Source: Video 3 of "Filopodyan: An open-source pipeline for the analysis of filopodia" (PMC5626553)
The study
The authors wrote a Fiji/R tool, Filopodyan, that outlines filopodia in time-lapse images, tracks them and measures their shape, movement and fluorescence. It was developed on Xenopus retinal ganglion cell growth cones and also tried on other cell types.

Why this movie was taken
It is a test of the tool in living tissue. It shows epidermal leading edge cells during dorsal closure in a living Drosophila embryo (end of stage 14), genotype en-Gal4; UAS-cd8mCherry, so en-Gal4-expressing cells carry a membrane-targeted mCherry. There is one panel. The single marker is shown in a false-colour intensity scale (dark blue low, white high). Software overlays: cyan, protrusion; orange/yellow, its base; green, its tip; numbers appear to be track labels. Overlays come from automated detection with some manual editing. Each frame is a maximum projection of 7–10 confocal sections (line-scanning confocal, 63× objective), every 15 s for about 10 min; the clock is min:s. The scale bar length is not stated for the video (5 µm in the matching figure).

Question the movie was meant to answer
How do the protrusions of these cells change over time, and how well does the software outline and follow them?

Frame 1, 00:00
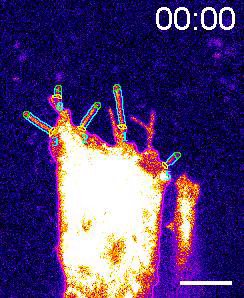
The system is the front of an epidermal sheet closing the dorsal hole of a fly embryo. The labelled block is a stripe of engrailed-expressing, posterior-compartment cells. CD8-mCherry coats their membranes, while neighbouring epidermis and the amnioserosa ahead stay unlabelled, so thin protrusions stand out. From other work, an actin cable along the leading edge and amnioserosa contraction help draw the sheets together. Actin-bundle filopodia and small lamellipodia reach ahead, and where opposing fronts meet they help matching segments find each other and zip shut. The movie asks how these protrusions grow, bend and retract, and whether the software can follow them.

At the start, the front is already actively protrusive, and no labelled opposing stripe is in view, so these filopodia seem to be exploring rather than engaging a matching partner. Several straight filopodia fan out from the front and its corners, the longest about 4 µm if the bar is 5 µm. Broader, dimmer membrane at some bases is probably thin lamella. A forked protrusion, either branched or two overlapping in projection, and a thin neighbour of filopodium 1 are not outlined as filopodia. Saturated signal hides cell borders within the stripe. A narrow labelled strip beside it is probably a separate engrailed-positive cell.

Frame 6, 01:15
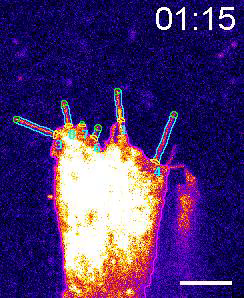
The leading edge is turning over its filopodia much faster than the sheet itself moves, and the front gains no ground in 75 s. Filopodium 2 swings and shortens from about 2.6 µm to a stub within a minute, and the stub is renumbered 7 by 01:15, while its neighbour 6 sprouts, peaks around 45 s and is already shrinking. Such reversals probably reflect tip actin assembly losing to rearward flow and disassembly. Filopodia 1 and 3 persist, with 3 lengthening by about 1 µm, so their bundles are perhaps better stabilised. Filopodium 0 loses its kink and its tip draws back about 1.5 µm as the peak beneath it subsides.

The fork closes like scissors: its two tips swing from over 2 µm to about 1.3 µm apart by 00:30, and at 00:45 a single shaft remains as filopodium 4, now near 5 µm. The arms probably merged, though one could have collapsed between frames. At the corner, filopodium 5 is no longer outlined, and a thin process appears to bridge to the neighbouring labelled strip. This may be contact between the cells, or overlap in projection; an earlier side bridge lasted only briefly. The strip's dimming could be a focus shift.

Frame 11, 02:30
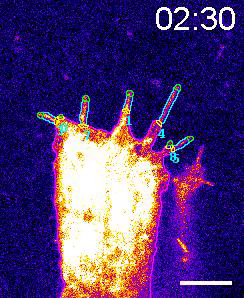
The leading edge now moves forward while individual filopodia still turn over. The stripe's bright body gains roughly 0.5–1 µm, and thin membrane spreads ahead of it between and beneath the filopodia, filling the notch beside filopodium 1 late. The sheet is probably beginning to advance, with branched-actin lamellar protrusion likely adding the web, although drift of the embryo could contribute. Filopodium 1's tip holds roughly level as membrane climbs its shaft, so its outlined length falls from about 2.8 to 1.7 µm without matching tip retraction. Filopodium 4's tip advances steadily, about 2.5 µm in 75 s, yet its outline shortens because its base broadens forward.

Filopodium 3 instead truly retracts, from about 4 to under 2 µm, weakening my suggestion that its bundle was stabilised. Filopodium 0 shrinks to a stub and 6 disappears. Filopodium 7 grows back to about 2.5 µm from the stub left by 2, so a nearly collapsed filopodium can restart at the same site.

The corner bridge leaves the neighbouring strip by 01:30 and swings up beside the adjacent process; at 01:45 only one shaft, outlined as 5, is visible. The pair probably merged, and any contact was brief. The labelled strip spreads and sends out its own spikes, supporting a protrusive cell. The software misses 4 and 5 at 02:15, although both remain visible.

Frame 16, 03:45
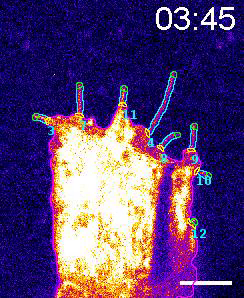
The leading edge keeps extending thin membrane while its filopodia regroup, and the neighbouring labelled cell joins the front. Filopodium 4's tip advances about 1.4 µm by 03:15, then stalls. Its outline reaches about 6.5 µm, partly because its thick base thins early, and it ends bowed, so perhaps it is less firmly supported or meeting resistance.

A second spike rises beside filopodium 1 around 03:00. By 03:30 the two form one broad peak with a single shaft, labelled 11, probably because neighbouring bundles converged and the tracker lost identity. Filopodium 8 likewise probably continues 5, and bends at the end. The fringe beneath 7 moves forward about 1 µm with its tip, and the bright body behind it gains at least half a micrometre, although contours along the stripe's flank hardly move.

The neighbouring cell brightens along its length, too fast for new CD8-mCherry synthesis, so it probably moved into the imaged depth or thickened. Its spikes, outlined as 9 and 10, predate detection. From 03:15 a membrane bridge persists at the front while a gap remains behind it, suggesting contact, though projection overlap is possible.

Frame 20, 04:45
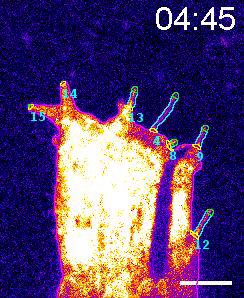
The leading edge is exchanging long spikes for thin webbing, and filopodium 4 finally withdraws. Its tip pulls back about 2 µm, fastest around 04:00–04:15, cutting its length from about 6 to 4 µm. It straightens as it shortens, perhaps because rearward actin flow now outpaces tip assembly and takes up slack. The stripe's bright body meanwhile gains roughly 0.6–1.4 µm and its flank contours also shift forward, so the sheet itself is probably advancing, unless the embryo drifted.

At the far corner, membrane spreads between filopodia 3 and 7 by 04:30, then narrows into two tapered spikes. These are probably the same protrusions renumbered 15 and 14, since membrane climbing their shafts leaves only the tips outlined. Filopodium 11's peak divides again: 13 takes the dominant position beside a shorter bump, though tilting and regrowth are hard to separate.

Membrane advances beneath 8 as its tip retracts, leaving a stub. The neighbouring cell extends 12 sideways to about 2.5 µm within 30 s, after which it plateaus. Its bridge to the main stripe persists and arches about 1.5 µm forward over the remaining gap, strengthening the case for contact, though not proving adhesion.

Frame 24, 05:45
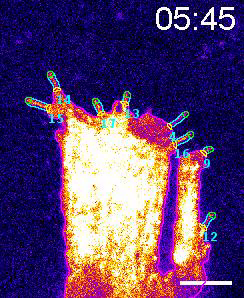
The leading edge now shifts from long reach to broad webbing, mainly beside filopodium 4. Filopodium 4's tip withdraws by nearly 2 µm, while membrane beneath it spreads into a low, blunt fan, cutting its outlined length from about 4 to 2 µm. Branched-actin growth is probably filling the edge as the filopodial bundle shortens. The software misses 4 at 05:15, though it remains visible.

The bridge to the neighbouring cell opens between 05:00 and 05:15, leaving 16 as a free spike on the main stripe. The bridge was therefore probably a bent filopodium lying across the neighbour, either briefly touching it or overlapping in projection; this weakens my case for durable contact. The neighbour's 9 and 12 shorten too.

Protrusion continues elsewhere: 14 extends by about 1 µm and leans outward until 05:30, then its outline shortens as its base climbs and its tip holds. Spike 17 and a smaller neighbour emerge from the filling notch. By 05:45 a small loop of membrane sits against shortened 13, perhaps neighbouring spikes merging.

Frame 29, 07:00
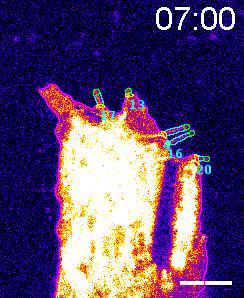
The leading edge is bundling separate filopodia into broader, shared protrusions. At the far corner, 19 sprouts beside 14 by 06:00 and lengthens until the two form a V. Their tips then draw back, the label 14 apparently jumps to 19, and by 07:00 the cluster, including 15, has become one blunt paddle, probably through tip retraction and membrane spreading along converging shafts. The software outlines no filopodium there.

Filopodium 17's tip and base both advance nearly 1 µm as a thin web spans the notch, enclosing a dim pocket. The loop beside 13 is gone by 06:00, so it was transient; a bump on 13's other side then merges into a tall, webbed peak.

The fan beside 4 recedes. Filopodia 4 and 16 swing almost parallel and look longer mainly because their bases retreat. The neighbouring cell loses 9 and 12, then extends 20, and thin membrane again appears to span the front of a widening gap, still not proof of adhesion. The stripe's rear brightens, probably through a depth change.

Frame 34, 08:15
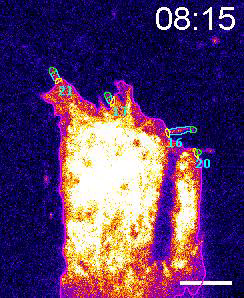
The leading edge is breaking broad protrusions back into spikes while neighbouring filopodia coalesce, so webbing and filopodia are interconvertible states rather than a one-way progression. The blunt corner paddle sharpens by 07:15, and 21 advances roughly 1.5 µm before levelling off from 07:45. A second arm then grows outward from its flank and is pointed by 08:00, although the software does not outline it. Bundles kept within the paddle probably resumed growth, though new ones are possible.

Filopodia 4 and 16 already meet at their tips by 07:15, enclosing a gap that narrows by 07:30, and are a single shaft by 07:45. They probably zippered together from the tip back, as actin bundles do in spreading fibroblasts (PMC7296148), though one could have folded onto the other; the label 16 now covers both.

The two points of 13's peak become one column, which bends over and ends hooked, suggesting a poorly supported or resisted tip. Filopodium 17 leans toward it as membrane fills its base. The neighbouring cell re-extends a faint spike beyond 20's outline, while its front bridge remains ambiguous. The stripe itself shows no clear advance.

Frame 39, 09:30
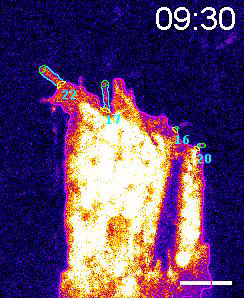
The leading edge lets webbing collapse around its filopodia, so they appear to lengthen suddenly with little tip growth. Filopodium 17's tip advances only about 1 µm overall. By 09:15 a web joins it to the column beside it; 15 s later the web has withdrawn, exposing a 2.5 µm shaft and an open slit. Disassembly or rearward flow of branched actin probably leaves the stiffer bundle standing.

At the far corner, 21's tip moves outward until about 08:45, then stalls while membrane broadens along the shaft. As that membrane recedes, the same projection is probably relabelled 22. Its side arm is absorbed by 08:45, and small spikes line the corner by 09:30.

The hooked column straightens by 08:30, splits, webs over and becomes blunt again, so its bend was transient. Filopodium 16 shortens and swings forward, though a faint shaft remains beyond its final stub outline. Filopodium 20 also draws back after 08:45. Membrane still spans the gap's front, but no zippering is visible.

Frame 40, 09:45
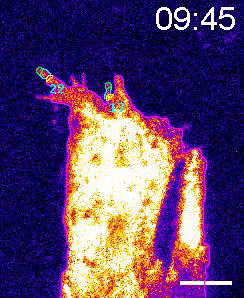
The leading edge refills its webbing within 15 s, so the collapse around filopodium 17 was brief. Membrane again joins 17 to the neighbouring column and closes most of the slit, halving 17's outline from about 2.5 to 1.1 µm while its tip hardly retreats and leans slightly toward the column. Filopodium 22 likewise shortens on paper, from about 2.3 to 1.2 µm, although its tip holds or edges outward. Thin membrane probably flickers around more persistent bundles, so tip position is a better guide to filopodial growth here than outlined length.

The column does the reverse: its shoulder shrinks back, leaving a tapered spike of nearly unchanged height. At the far corner, a side spike extends by roughly 0.5 µm and two fine spikes now stand behind 22, none outlined. Labels 16 and 20 disappear as the fringe takes in 16's stub, though its faint shaft remains. Membrane still spans the front of the gap, now notched, without zippering or clear sheet advance.

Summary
The labelled stripe is the leading edge of posterior-compartment epidermis, and CD8-mCherry shows its membrane. The edge samples the space ahead with filopodia, probably actin-bundle based, and with thin webs that are probably branched-actin lamella. The two interconvert. Early on, filopodium 2 collapsed within a minute, then regrew from its stub as 7, and 6 came and went. Filopodium 4 lasted for minutes, reaching about 6.5 µm by 03:15 if the bar is 5 µm, then withdrawing to about 2 µm by 05:45. Webs then filled in beside it. At the far corner, spikes fused into a paddle by 07:00 and re-sharpened by 08:15; 4 and 16 merged between 07:15 and 07:45. Webbing around 17 collapsed and refilled between 09:15 and 09:45.

No opposing stripe appeared, so this is exploration before zippering. Behind the webs, the stripe's bright body moved forward about 3 µm overall, mostly between 01:15 and 04:45, averaging near 0.4 µm/min. Contours along its flank also shifted forward, so web spreading alone does not explain it. Slow closure is likely, since wild-type fronts start near 0.55 µm/min in other work (PMC9102720), but embryo drift is not excluded.

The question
The movie answers it partly. It clearly shows protrusions growing, bending, retracting, webbing over and merging within 15 s to several minutes. The software follows isolated, straight filopodia well (1 and 3 at 00:00–02:30; 14 and 15 at 05:45). It does less well where webs and bundles mix: 4 is missed at 02:15 and 05:15, labels change at 01:15 (2 to 7), 03:30 and around 07:00, and the paddle at 07:00 and the fine spikes at 09:45 go unoutlined. Outlined length often changes because the base moves (17 at 09:15–09:45), so tip position reports growth better. Only two are outlined at 09:45, against eight at 05:45, but missed spikes mean this is not a true count. One embryo and no manual reference limit any accuracy estimate.

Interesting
1. Webs collapse and refill around persistent shafts (17, 09:15–09:45). Branched actin may turn over faster than bundles do. I am fairly sure of the shape change, less so of the cause: as of 2020, one study knew of no reported Arp2/3 role in these protrusions (PMC7665897). Imaging an actin reporter with Arp2/3 and Enabled markers, then reducing each protein, would test it.

2. The separate labelled cell lies across an unlabelled gap, with labelled tissue behind the gap at 05:45. In other work, "mixer" cells at the leading edge switch on engrailed and then cross from the anterior into the posterior compartment (PMC2882433). There, en-Gal4 reporter signal in mixer cells was weak even at stages 15–16, whereas this cell becomes about as bright as the stripe on this saturating scale. A mixer cell therefore seems unlikely, and a fold or an outlying posterior cell fits better. Lineage tracing with an all-cell membrane marker and Engrailed staining would decide.

3. Neighbouring filopodia repeatedly became one shaft: probably the fork at 00:00–00:45, the corner pair at 01:15–01:45, 1 and its neighbour by 03:30, and most clearly 4 and 16, whose tips met first. Actin bundles merge from the tip like a zipper in fibroblasts (PMC7296148); adhesion could do this if they belong to different cells. I am moderately sure they merged, though projection could hide overlap. Faster volumetric imaging with single-cell labels and an E-cadherin reporter would test this.

